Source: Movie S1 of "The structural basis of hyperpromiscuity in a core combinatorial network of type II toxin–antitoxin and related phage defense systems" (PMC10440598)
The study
The authors predict toxin–antitoxin gene pairs across microbial genomes, model the protein complexes, and test selected toxins and antitoxins by expressing them in E. coli.

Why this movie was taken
It follows cells carrying one toxin, toxFtsL (D9) from Gelidibacter mesophilus, under an arabinose-inducible promoter. The cells are E. coli BW25113 expressing YFP-FtsZ; FtsZ is the main scaffold protein of the bacterial division machinery. Left column: uninduced (no arabinose). Right column: induced (0.2% arabinose). Top row: phase contrast; middle row: YFP-FtsZ fluorescence (grey); bottom row: merge, with YFP-FtsZ in green. Cells grow in MOPS/glycerol medium and are imaged every 5 min for 220 min; a clock in minutes is printed at top left. Playback is 5 time points per second. Scale bar 3 µm. The file opens with a text card. When arabinose was added relative to the first image is not stated.

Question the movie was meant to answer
Do growth, cell shape, division and the distribution of YFP-FtsZ differ between cells with and without toxin induction, and if so, how and when?

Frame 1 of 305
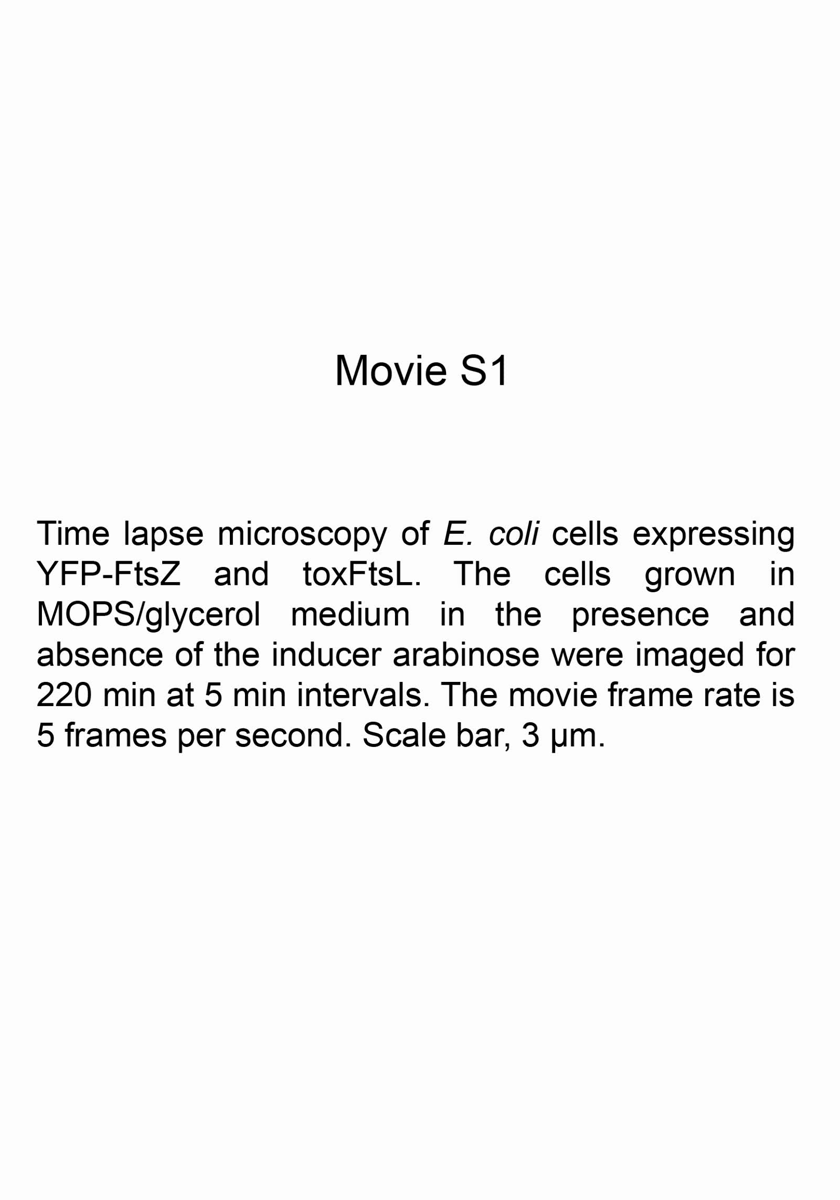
E. coli divides by building a ring at midcell. FtsZ, a tubulin-like GTPase, polymerises into short treadmilling filaments, which FtsA and ZipA tether to the membrane. The Min system and the nucleoid normally keep these filaments away from the poles and the unsegregated chromosome. The ring then recruits later proteins, including the FtsQLB complex; FtsL and its partners help activate the septal wall synthase FtsWI, so the envelope constricts. Elongation of the side wall uses separate machinery, so cells blocked only in division usually keep growing into filaments.

YFP-FtsZ reports where FtsZ gathers: a band at midcell would mean a ring, a diffuse signal unassembled protein. Arabinose switches on toxFtsL, whose name suggests a link to FtsL, though that alone does not establish its target. If it blocks a late step, FtsZ rings could persist in lengthening cells; if it disrupts FtsZ assembly, rings should vanish; if it damages the envelope or metabolism broadly, growth itself should falter.

The state of the cells is still unknown, because this opening card shows only the experimental description: YFP-FtsZ cells with toxFtsL, with and without arabinose, over 220 min. The uninduced cells will provide the baseline for growth and division.

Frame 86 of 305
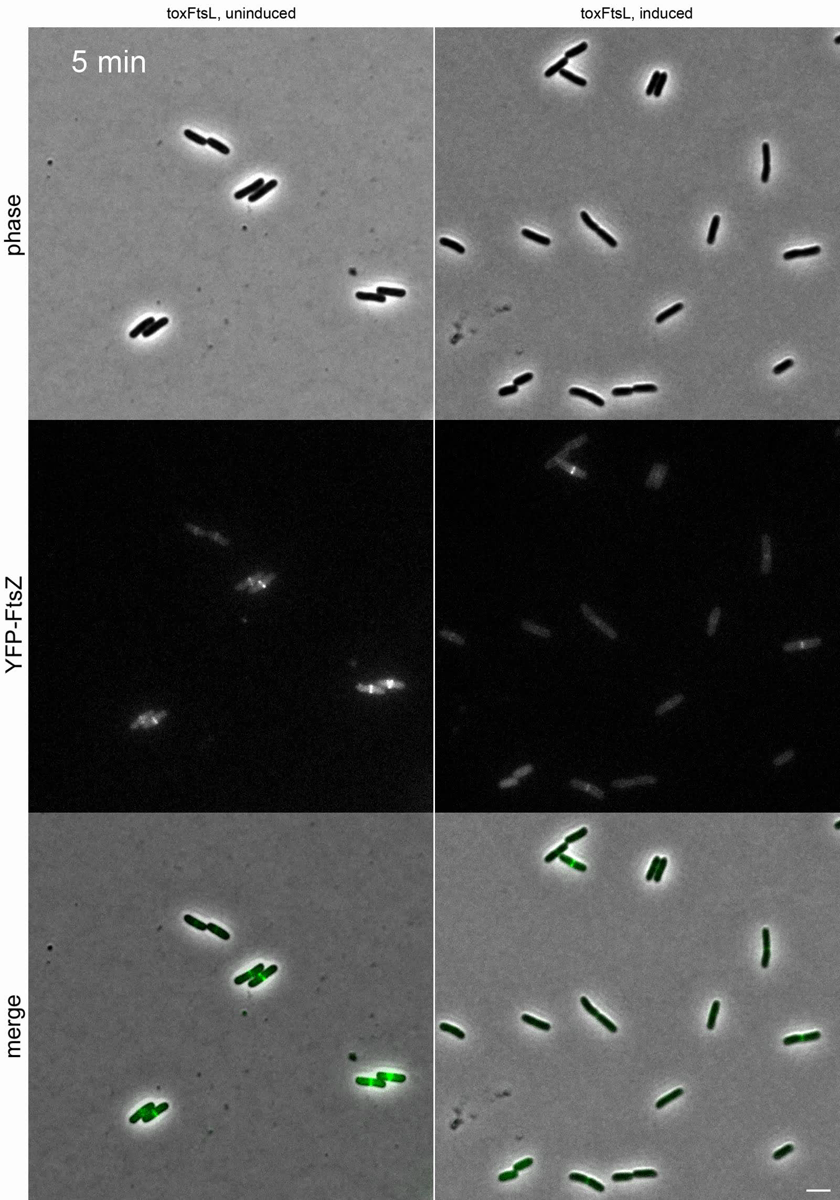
At 5 min both populations are short rods, so any effect of toxFtsL on cell shape has yet to appear. The uninduced cells lie in four pairs, probably sisters from recent divisions. Most already concentrate YFP-FtsZ in a band or spot near midcell, so they are assembling rings for the next division; the dimmest pair shows only weak ones.

Induced cells include singles, touching pairs and a few longer rods with a midcell notch, so division was probably under way until recently. Clear YFP-FtsZ bands appear in only a few, while most show a faint, diffuse signal. This could be an early loss of rings, but lower YFP-FtsZ levels or differences in cell-cycle stage would look similar, and the time of arabinose addition is unknown. At least some induced cells can still hold a ring. BW25113 lacks araBAD and cannot consume arabinose, so induction should last. Whether these cells lengthen, and whether rings form as they do, is the next test.

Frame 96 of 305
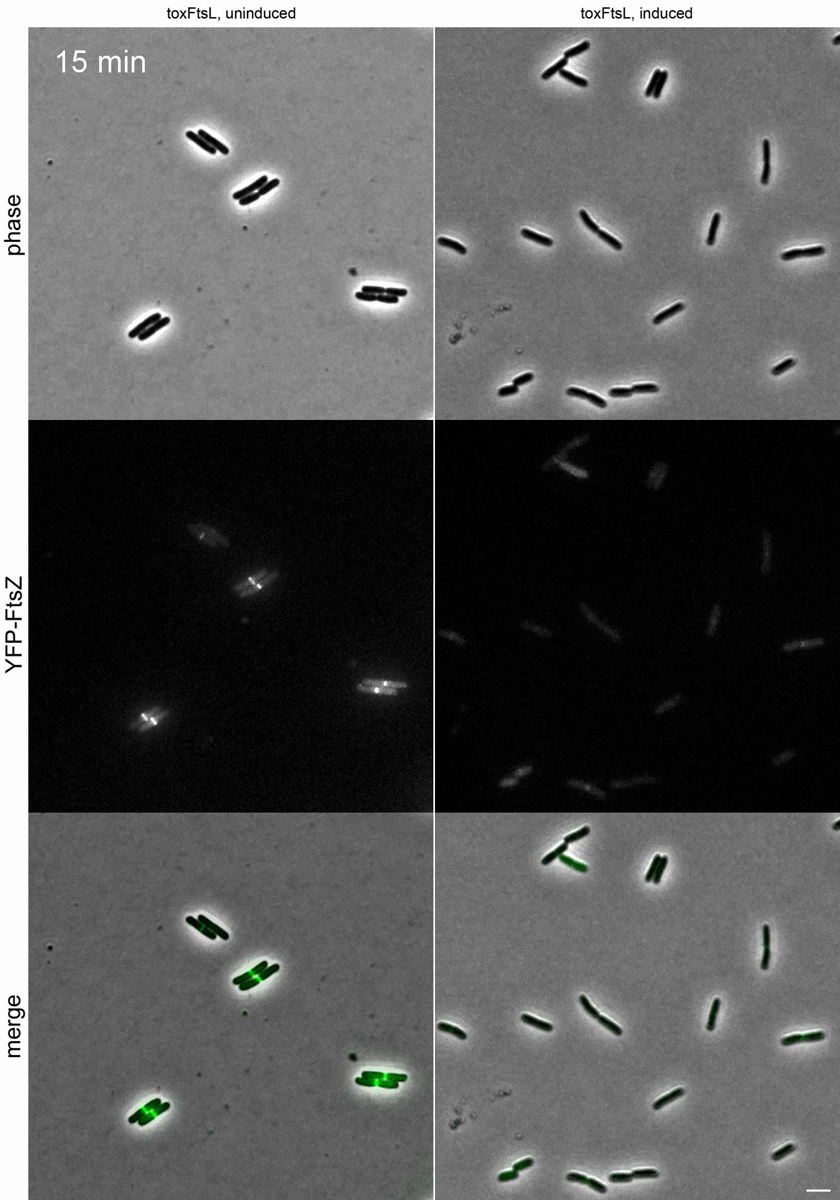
The uninduced cells are growing and beginning to divide again. Sisters elongate and slide from end-to-end toward side-by-side as they push past each other. YFP-FtsZ condenses into sharper midcell bands in the three brighter pairs, the right-edge pair is already notched at its bands by 15 min, and the dim pair now shows a clear band in one cell.

Induced cells vary. In the trio, the cell with the brightest ring keeps it at 10 min but shows only diffuse signal at 15 min, without an obvious septum, so that ring has at least partly disassembled before dividing. The ring of the right-edge cell fades to a faint spot. In contrast, a notched cell in the bottom group and the dim left-edge cell gather FtsZ a little more sharply at midcell, so toxFtsL has not stopped ring assembly throughout the population. Existing notches become clearer and cells lengthen slightly, so growth and late constriction continue.

A band missing at one time point may be a short-lived lapse. It could reflect unstable FtsZ assembly or a wider effect on energy or the membrane; bleaching could dim the signal but would not by itself redistribute it.

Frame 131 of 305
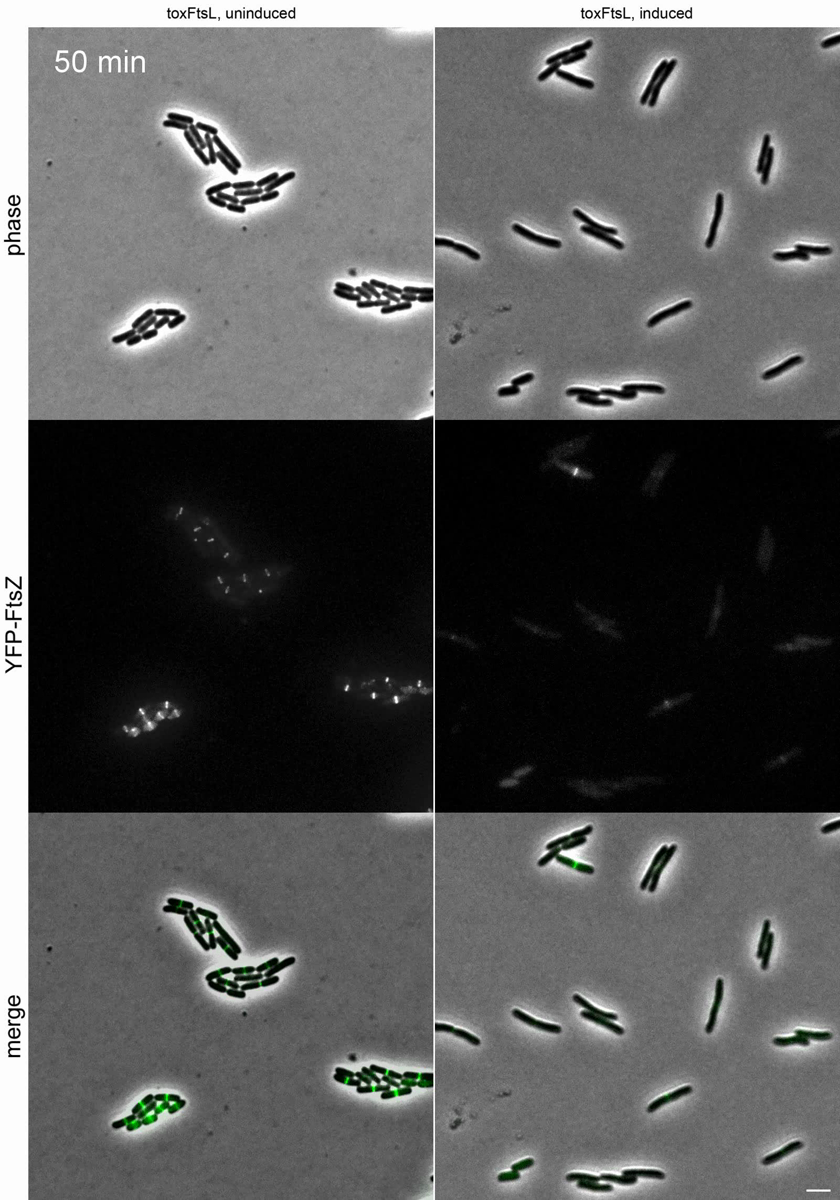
The uninduced cells complete repeated division cycles, about 20-25 min each: each pair first becomes about four cells, then a microcolony of roughly eight short rods. YFP-FtsZ bands brighten at midcell, vanish as sisters separate, and reappear in the daughters, as expected when each ring releases its FtsZ for reuse.

Under induction, four notched cells finish separating between about 25 and 45 min and their halves slide alongside each other, so constriction already under way can be completed. The right-edge cell concentrates YFP-FtsZ at its notch at 30 min before splitting. Most unnotched cells instead lengthen by about half to nearly double without separating, while one touching pair in the lower left adds only about a tenth. Envelope synthesis continues, but new division is lagging.

The trio cell's ring starts to return at 20 min, is bright by 25-30 min and stays to 50 min without visible constriction, so its earlier loss was brief. Dimmer cells also build midcell bands, distinct in the left-edge cell and in the one below centre from 25 min, weaker in the pair near the top. FtsZ assembly and site selection therefore work in many cells; toxFtsL is more likely delaying ring maturation or constriction here, though slow growth could contribute.

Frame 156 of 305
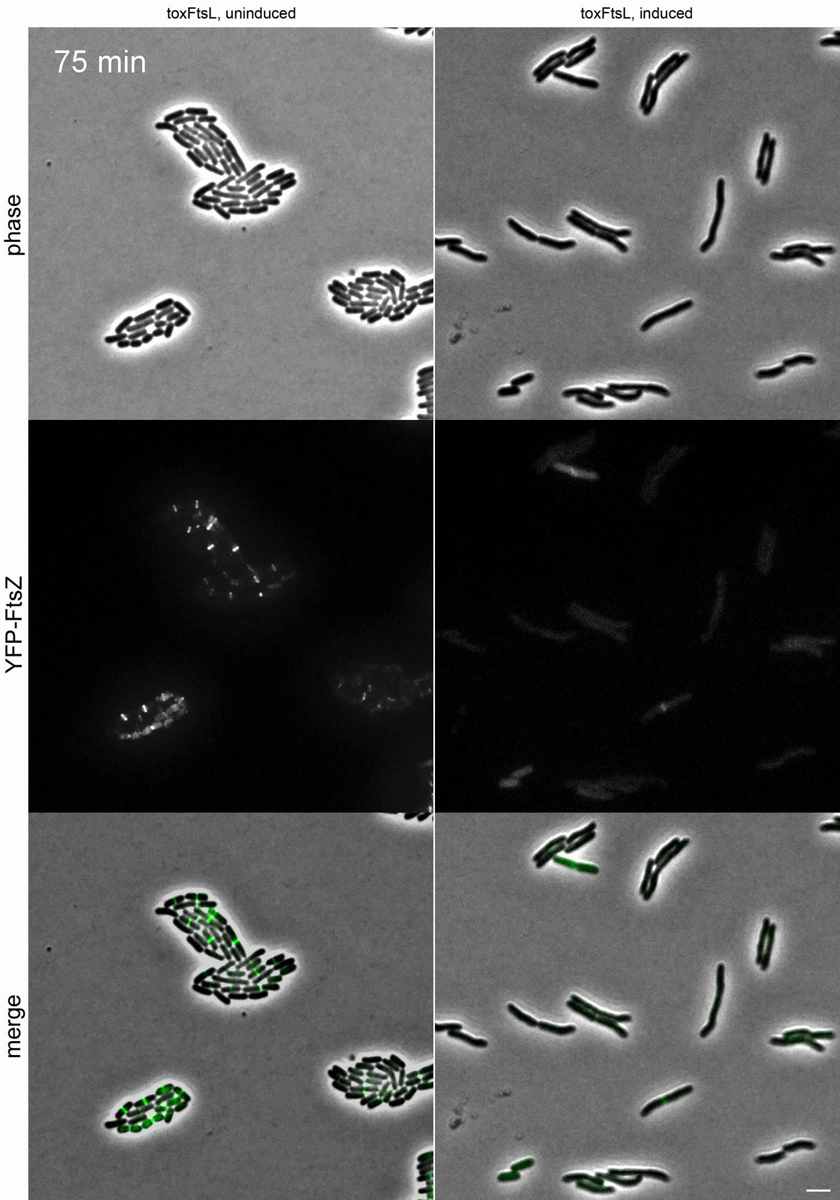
Most induced cells now reach a delayed division. The pair near the top becomes four cells and the two dim trio cells each split by about 60-65 min, the left-edge cell separates into sliding halves by 65 min, and the lower-right cell splits by about 75 min. Their dim midcell FtsZ bands vanish around separation, as in normal division, so toxFtsL slows the path to constriction without blocking it in these cells.

Growth is slowed too, but not stopped: induced cell area rises by about 30% in 25 min, against about 70% for an uncrowded uninduced colony. A cell right of centre takes another route, reaching about 11 µm with only weak, passing FtsZ bands and no septum, and so becomes a filament. The short touching pair still barely grows.

The bright trio cell keeps its ring to 65 min, then FtsZ spreads along the cell and breaks into weak spots by 75 min without separation. The cell below centre, by contrast, holds a compact midcell band throughout. Ring upkeep therefore differs between cells, and reduced growth or energy could cause this as easily as a specific FtsL block.

Uninduced microcolonies roughly double in number while staying short, with FtsZ cycling between bands and dispersed protein. Bands dim in the right-edge colony by 75 min, perhaps from crowding or focus.

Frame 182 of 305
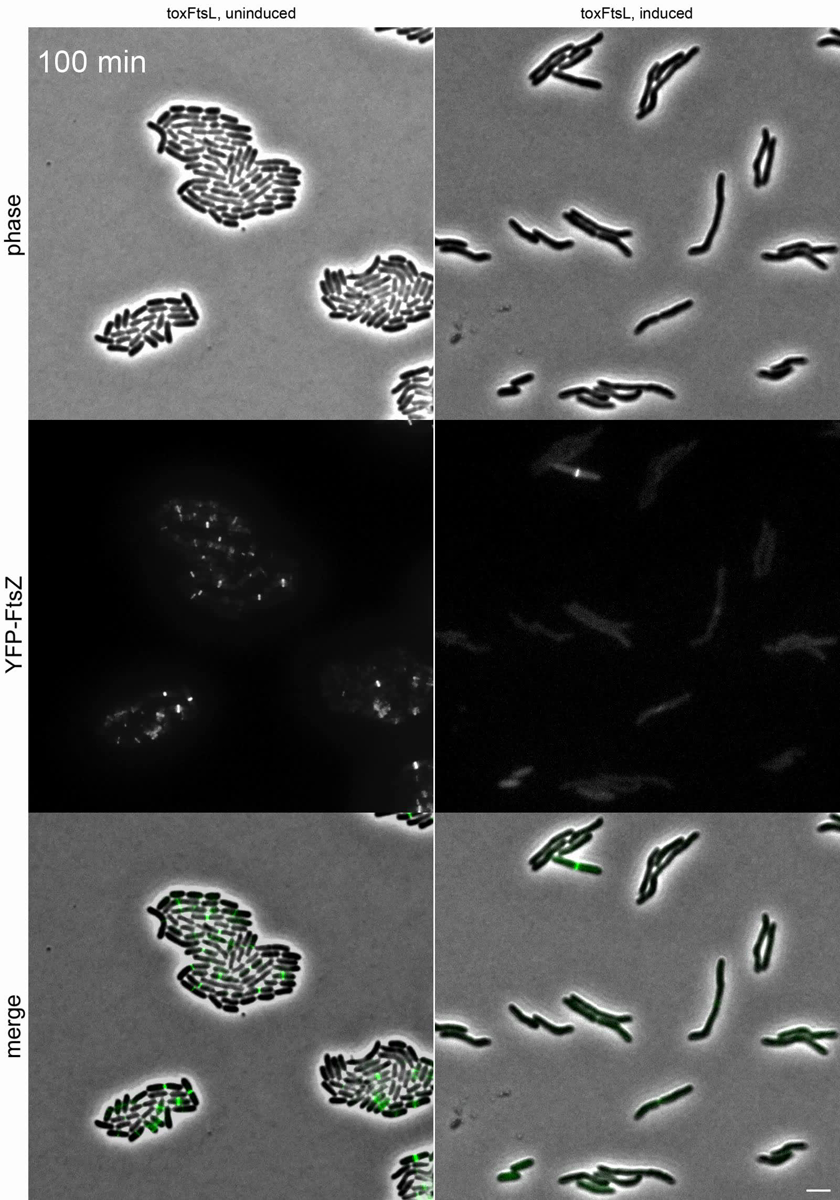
The induced cells slow sharply but still finish some delayed divisions. The notched cell left of centre separates at about 90-100 min, and the halves of the lower-right cell slide past each other, so septal synthesis still works in at least some cells. The cell below centre keeps its compact central band to 95 min, about 70 min after it appeared, and loses it by 100 min as its midcell notch deepens. That ring lasts about three uninduced division cycles before FtsZ leaves, which points to slow maturation or constriction.

Total induced cell area rises only about 12% in these 25 min. The filament right of centre is still undivided and reaches nearly 14 µm, with weak FtsZ bands that come and go. Cells that have already divided mostly show diffuse signal and do not rebuild clear rings, perhaps because growth, energy or ring assembly is failing.

The trio cell rebuilds a midcell ring by 80 min, which splits briefly at 85 min and is compact and bright by 90-100 min, without obvious constriction. FtsZ there can still assemble at the right site.

Uninduced colonies keep expanding as short rods, and two merge. Bright bands return in the right-edge colony, so its earlier dimming was not a lasting effect of crowding.

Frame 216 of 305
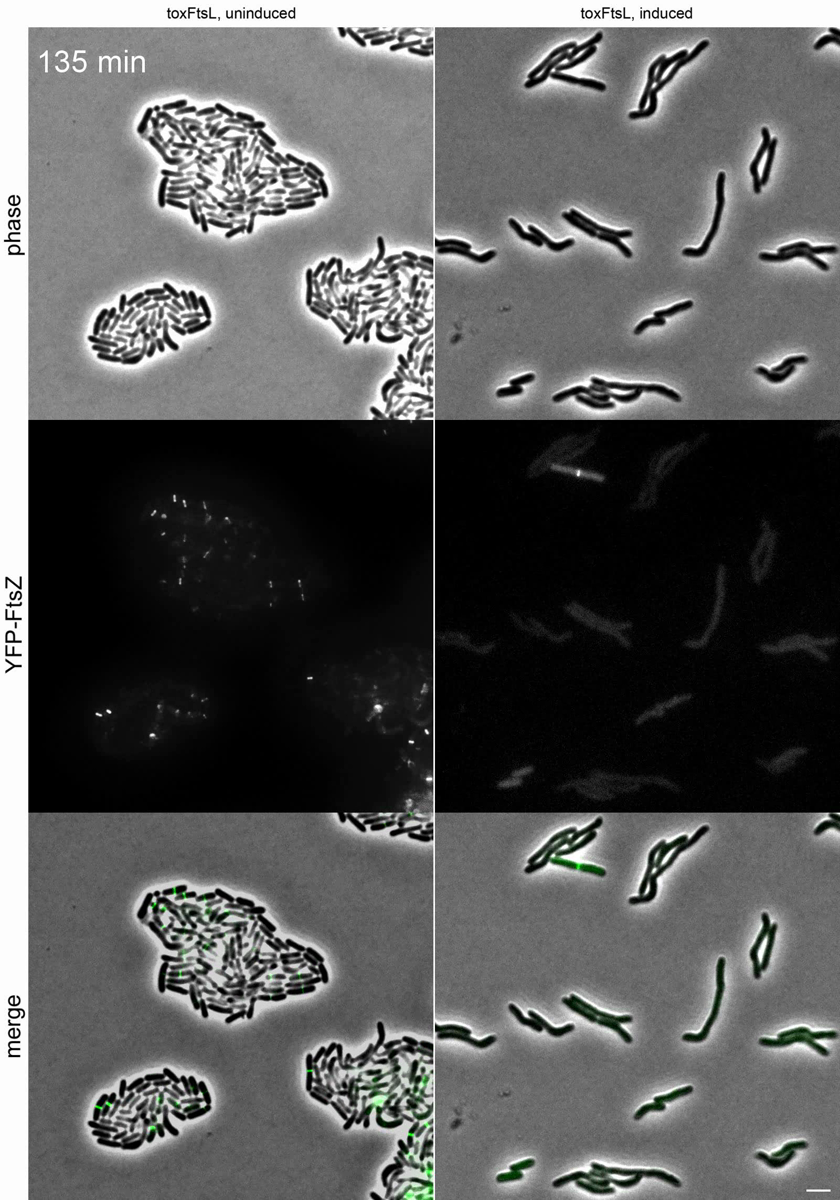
The induced cells barely grow, yet at least one still completes a division. The notched cell below centre separates by about 110 min, within 10-15 min of losing its FtsZ band, and its halves then slide past each other. FtsZ apparently left this constriction late and septal synthesis finished afterwards. Total induced cell area rises only about 10% in 35 min, while an uninduced colony with free margins grows by nearly 80%. The long bent filament adds under 1 µm, and YFP-FtsZ stays diffuse in most groups. A selective division block should leave elongation running, so toxFtsL probably also reduces envelope synthesis, energy supply or general metabolism.

The trio cell keeps a midcell ring throughout these 35 min without visible constriction. FtsZ assembly remains possible there, but that ring seems stalled before or at activation of septal synthesis; this unusually bright cell may not represent the population.

Uninduced cells keep growing and dividing, and the right-edge colony meets its neighbour. Interior cells become disordered, probably as crowding tilts or stacks them, so blurred FtsZ there need not mean lost rings; sharp bands persist near the margins.

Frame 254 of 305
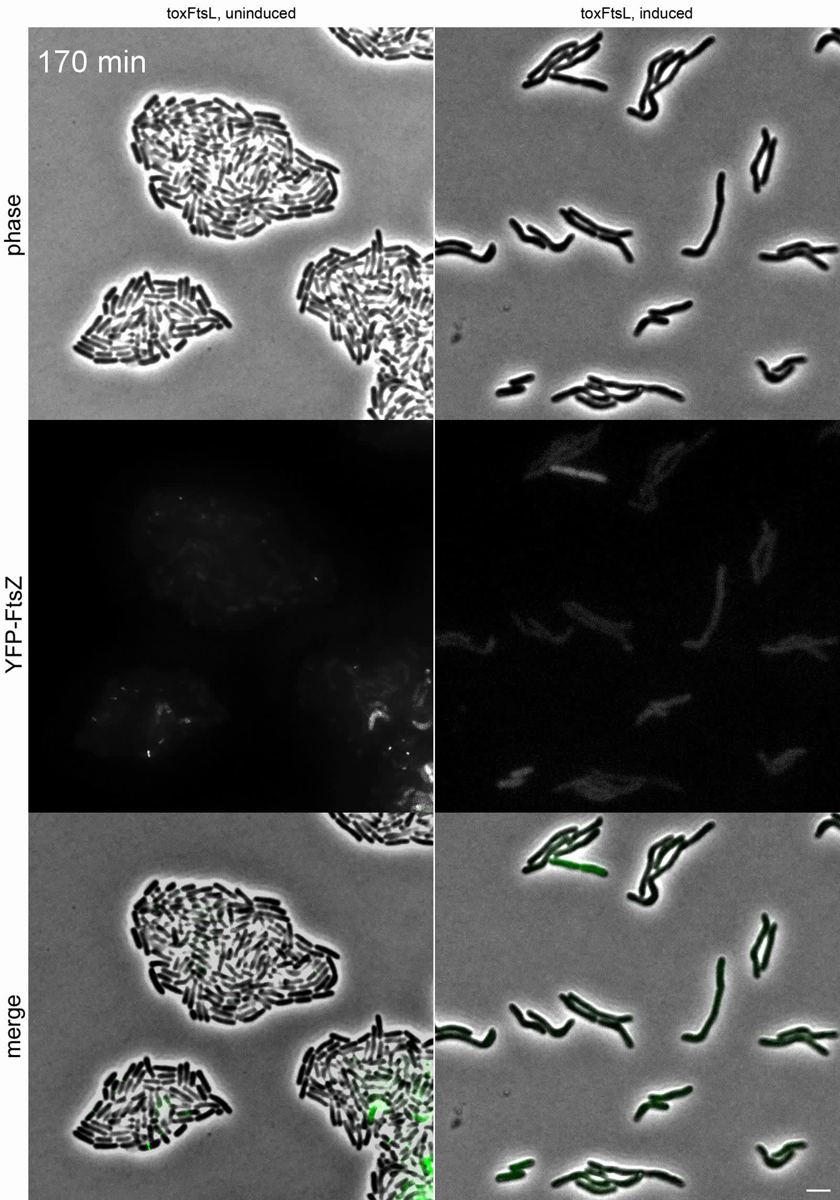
The induced cells are now close to growth arrest, and the trio cell loses its steady midcell ring. Its compact YFP-FtsZ band is gone at 140 min, within 5 min; weaker bands or spots return near midcell at 150-155 and 165 min but do not last, and there is no separation or clear constriction. Even a ring held from 90 to 135 min is therefore not permanent: in this cell FtsZ assembles and disperses repeatedly without productive division. Low energy, poor membrane anchoring or missing late partners could each cause that. The other induced cells bend or pivot slightly but add only about 6% in total area and stay phase-dark, so they show no sign of lysis yet.

Uninduced colonies still expand, but more slowly than before, and most sharp FtsZ bands fade by 160-170 min. Crowding, cells stacking out of focus, bleaching or nutrient limitation could explain this, so late ring loss alone no longer separates the populations. A few bright, curved, cell-sized YFP-FtsZ signals persist in the right-edge colony, too large for normal rings. Much greater growth and cell number still set the uninduced cells apart.

